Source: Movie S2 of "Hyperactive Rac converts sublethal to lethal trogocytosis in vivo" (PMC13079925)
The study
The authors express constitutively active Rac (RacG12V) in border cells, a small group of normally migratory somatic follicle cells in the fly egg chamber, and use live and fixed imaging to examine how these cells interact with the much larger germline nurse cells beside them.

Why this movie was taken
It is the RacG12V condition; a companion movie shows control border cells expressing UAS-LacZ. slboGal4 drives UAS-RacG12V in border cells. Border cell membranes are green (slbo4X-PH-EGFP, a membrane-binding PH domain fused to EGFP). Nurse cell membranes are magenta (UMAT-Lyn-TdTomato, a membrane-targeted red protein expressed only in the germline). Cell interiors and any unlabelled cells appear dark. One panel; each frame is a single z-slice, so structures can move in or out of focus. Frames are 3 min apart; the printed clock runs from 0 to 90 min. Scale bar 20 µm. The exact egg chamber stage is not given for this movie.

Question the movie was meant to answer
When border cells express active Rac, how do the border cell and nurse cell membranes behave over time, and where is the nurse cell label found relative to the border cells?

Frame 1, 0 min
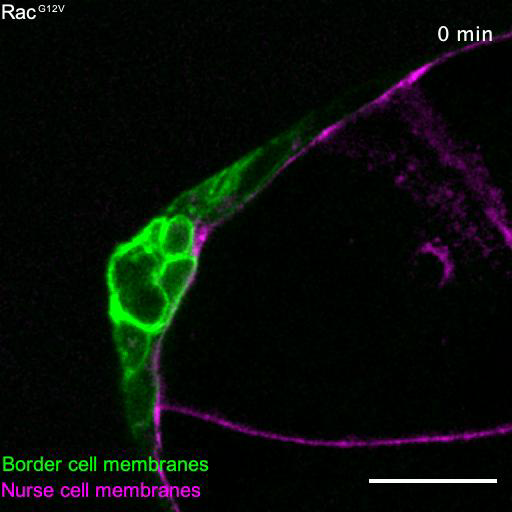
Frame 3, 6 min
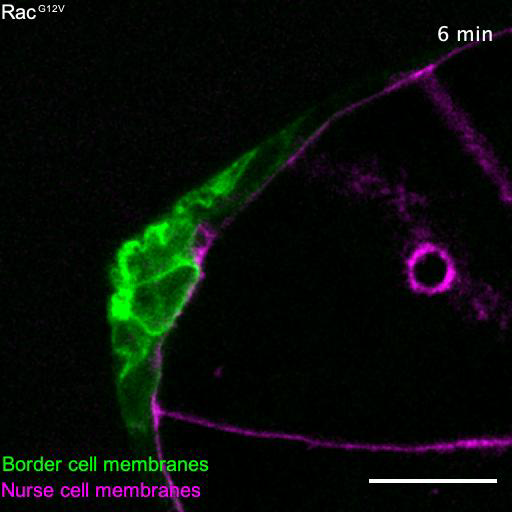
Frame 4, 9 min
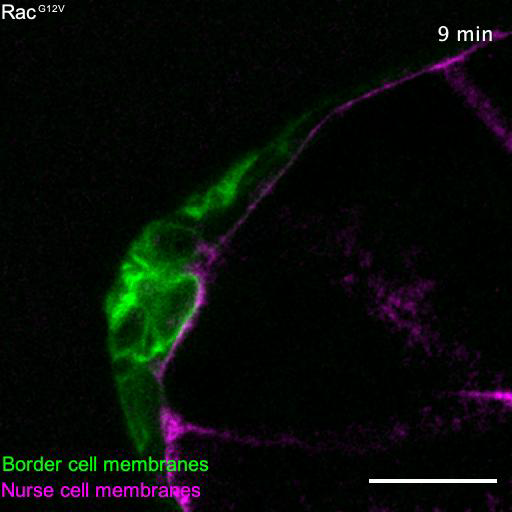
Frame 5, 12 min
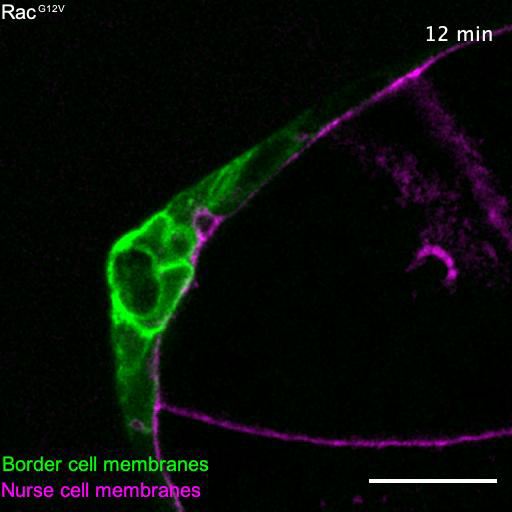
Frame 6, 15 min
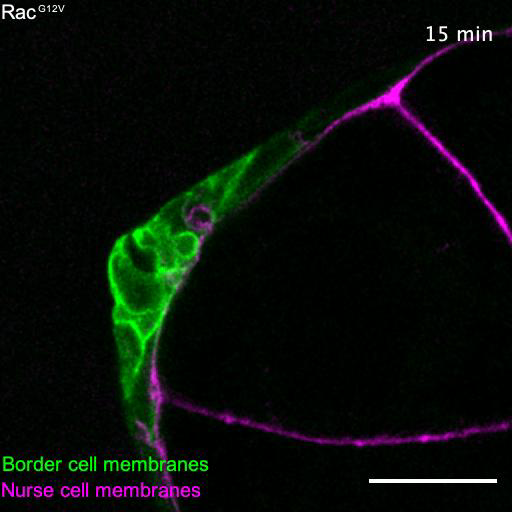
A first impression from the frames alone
The largest nurse cell cargo ends up in a weakly labelled neighbour, not in the brightest border cells. Seen: nurse cell membrane is a pocket on the shared surface at 0-3 min, a ring joined to that surface at 12-15 min, an oval without a clear neck by about 33-36 min, and a round vacuole holding a bright spot to 90 min. It lies in tissue with weak PH-EGFP. Bright border cells show only faint patches and one small spot. The ring canal arc seen at 0, 3 and 12 min reappears at 66-72 min. At these roughly similar depths the structure is attached early and separate late, so focus alone is a poor explanation. Inference: either low slboGal4-driven RacG12V is the best dose for completing uptake while high Rac keeps surfaces ruffling, or the cluster induces neighbours to engulf. Dim PH-EGFP need not mean low Rac.

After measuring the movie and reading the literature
One large bite sits in a dim neighbour
In one fly egg chamber a single somatic cell that is only faintly marked, next to the bright border cells, takes in a roughly 5-micrometre piece of nurse cell and keeps it for about an hour, but this is the same bite the authors already show in their figure and nothing shows that a lower Rac dose caused it.

Border cells carrying active Rac stay at the front of the egg chamber and bite the nurse cell beside them. The reader noticed that the biggest piece ends up in a faintly labelled cell above the bright cluster and suggested that a low Rac dose finishes uptake best. The tests this needs, a Rac marker, a lineage marker and z-stacks, cannot be run here, and everything below concerns one event in one chamber.

The piece is real. It begins as a pocket where bright cluster, dim tissue and nurse cell meet, becomes a ring joined to the surface at 12 min, and from 15-18 min lies in dim green tissue. It measures about 20-24 um2 early and 13-18 um2 later, and its interior mostly excludes host green. The red link to the nurse surface is strong at 27-33 min, weak or absent from 36 min, and gone at 66-72 min, when the slice best matches the 12 min depth. Small rings lie in between at 39-57 min, so separation is secure only by 66 min.

The contrast with the bright cells is overstated. A second pocket forms at 24-45 min beside and partly within bright cells, patches over 3 um2 appear in bright cytoplasm, and a 14-20 um2 mass gathers below late on, part of it surface membrane. The bright cell beside the host fades to near host level by 54 min, so label strength in one slice does not define a cell type. The host is brighter than distal follicle cells until late but equal to them at 90 min, which counts against calling it a border cell.

The dose idea has no support. GFP comes from its own slbo enhancer construct and not from the Rac transgene. A large ring sits in bright RacG12V border cells in Fig. 1F, and others overlie them in Movie S7, a projection. None of four other movies shows cargo favouring dim cells, though three are projections. Macrophage work shows Rac is switched off to finish large meals, but nothing here measures Rac.

The paper already shows this bite. Fig. 1H marks it at +12, +15 and +27 min and draws the ring in the top cell of the cluster. It also reports other follicle cells taking fragments in dying chambers. It leaves out only that this host is dim and that the body persists to 90 min.

I conclude this is an ordinary large bite in a weakly labelled cell, probably a border cell or recruit (0.6). A cell without active Rac remains possible (0.25).

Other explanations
1. Non-autonomous engulfment: a follicle cell without RacG12V, induced by the cluster or by an ailing germline, takes the bite. For: Fig. 5G-H shows other follicle cells taking fragments in shrunken RacG12V chambers, three points at about 22-40 um2, though the comparison is marked ns; text says follicle cells join in; host is dim and ends at distal level. Against: the paper places this in shrunken, dying chambers, whereas this uptake starts at 0-15 min in a chamber that looks intact. 0.25.
2. Low Rac is the best dose for closure and high Rac stalls it. For: inactivating Rac/Cdc42 is needed to complete uptake of large particles in macrophages (PMC4634337). Against: Rac was not measured; GFP comes from a separate slbo enhancer construct, not from UAS-Rac; bright RacG12V cells have large cargo (projection); Fig. 1I shows more cargo in RacG12V cells than in LacZ. 0.04.
3. Focus artefact: the body stays joined out of plane or lies in a bright cell at another depth. For: single slices, slice jumps at frames 3, 4 and 23, intermediate rings at 39-57 min. Against: at 66-72 min, the best depth match to 12 min, it is about 3 um from the surface with no red link. 0.06.
4. Normal anterior follicle cell uptake unrelated to Rac. For: stage 8 follicle cells contain small bits. Against: control fragments in follicle cells are mostly 3-4 um2, largest about 10 (Fig. 5H). 0.05.

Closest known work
PMC13079925 (source, opened): nearest. Same movie and same bite, treated as border cell engulfment; also reports uptake by other follicle cells upon death. Left as new: only the remark that this one host is dim and that the body persists to 90 min. PMC4634337 (opened, selected passages): in macrophages, Rac and Cdc42 are switched off at the cup to finish large-particle uptake; same idea as the dose hypothesis, different cells, no support from these pixels. PMC5712531 and PMC4922577 (not opened, abstract openings only): ovarian follicle cells engulf germline material as non-professional phagocytes; different trigger. PMC9205596 (not opened, abstract only): testis cyst cells remove live germ cell progenitors. PMC13143007 (commentary): not available to read.

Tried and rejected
Automatic ring fitting failed, as it locked onto bright arcs with unstable radii, and was replaced by hand ellipses, so areas carry operator error. Loss of PH-EGFP from the vacuole rim as a sign of sealing: rim/outside is 1.05-1.56 before 57 min and 0.78-1.31 in most later frames, but 1.57 at 81 min; noisy and slice-dependent, so not used. Surface-link test failed in frames where segmentation merged regions; discarded. Red summed inside the outline falls to 5,300 at 51 min, then rises to 36,600-52,500 at 75-90 min; slice changes make this uninterpretable. Absolute green against the control movie is not comparable because display gains differ (Fig. 1 says brightness adjusted, panel H '2X brighter').

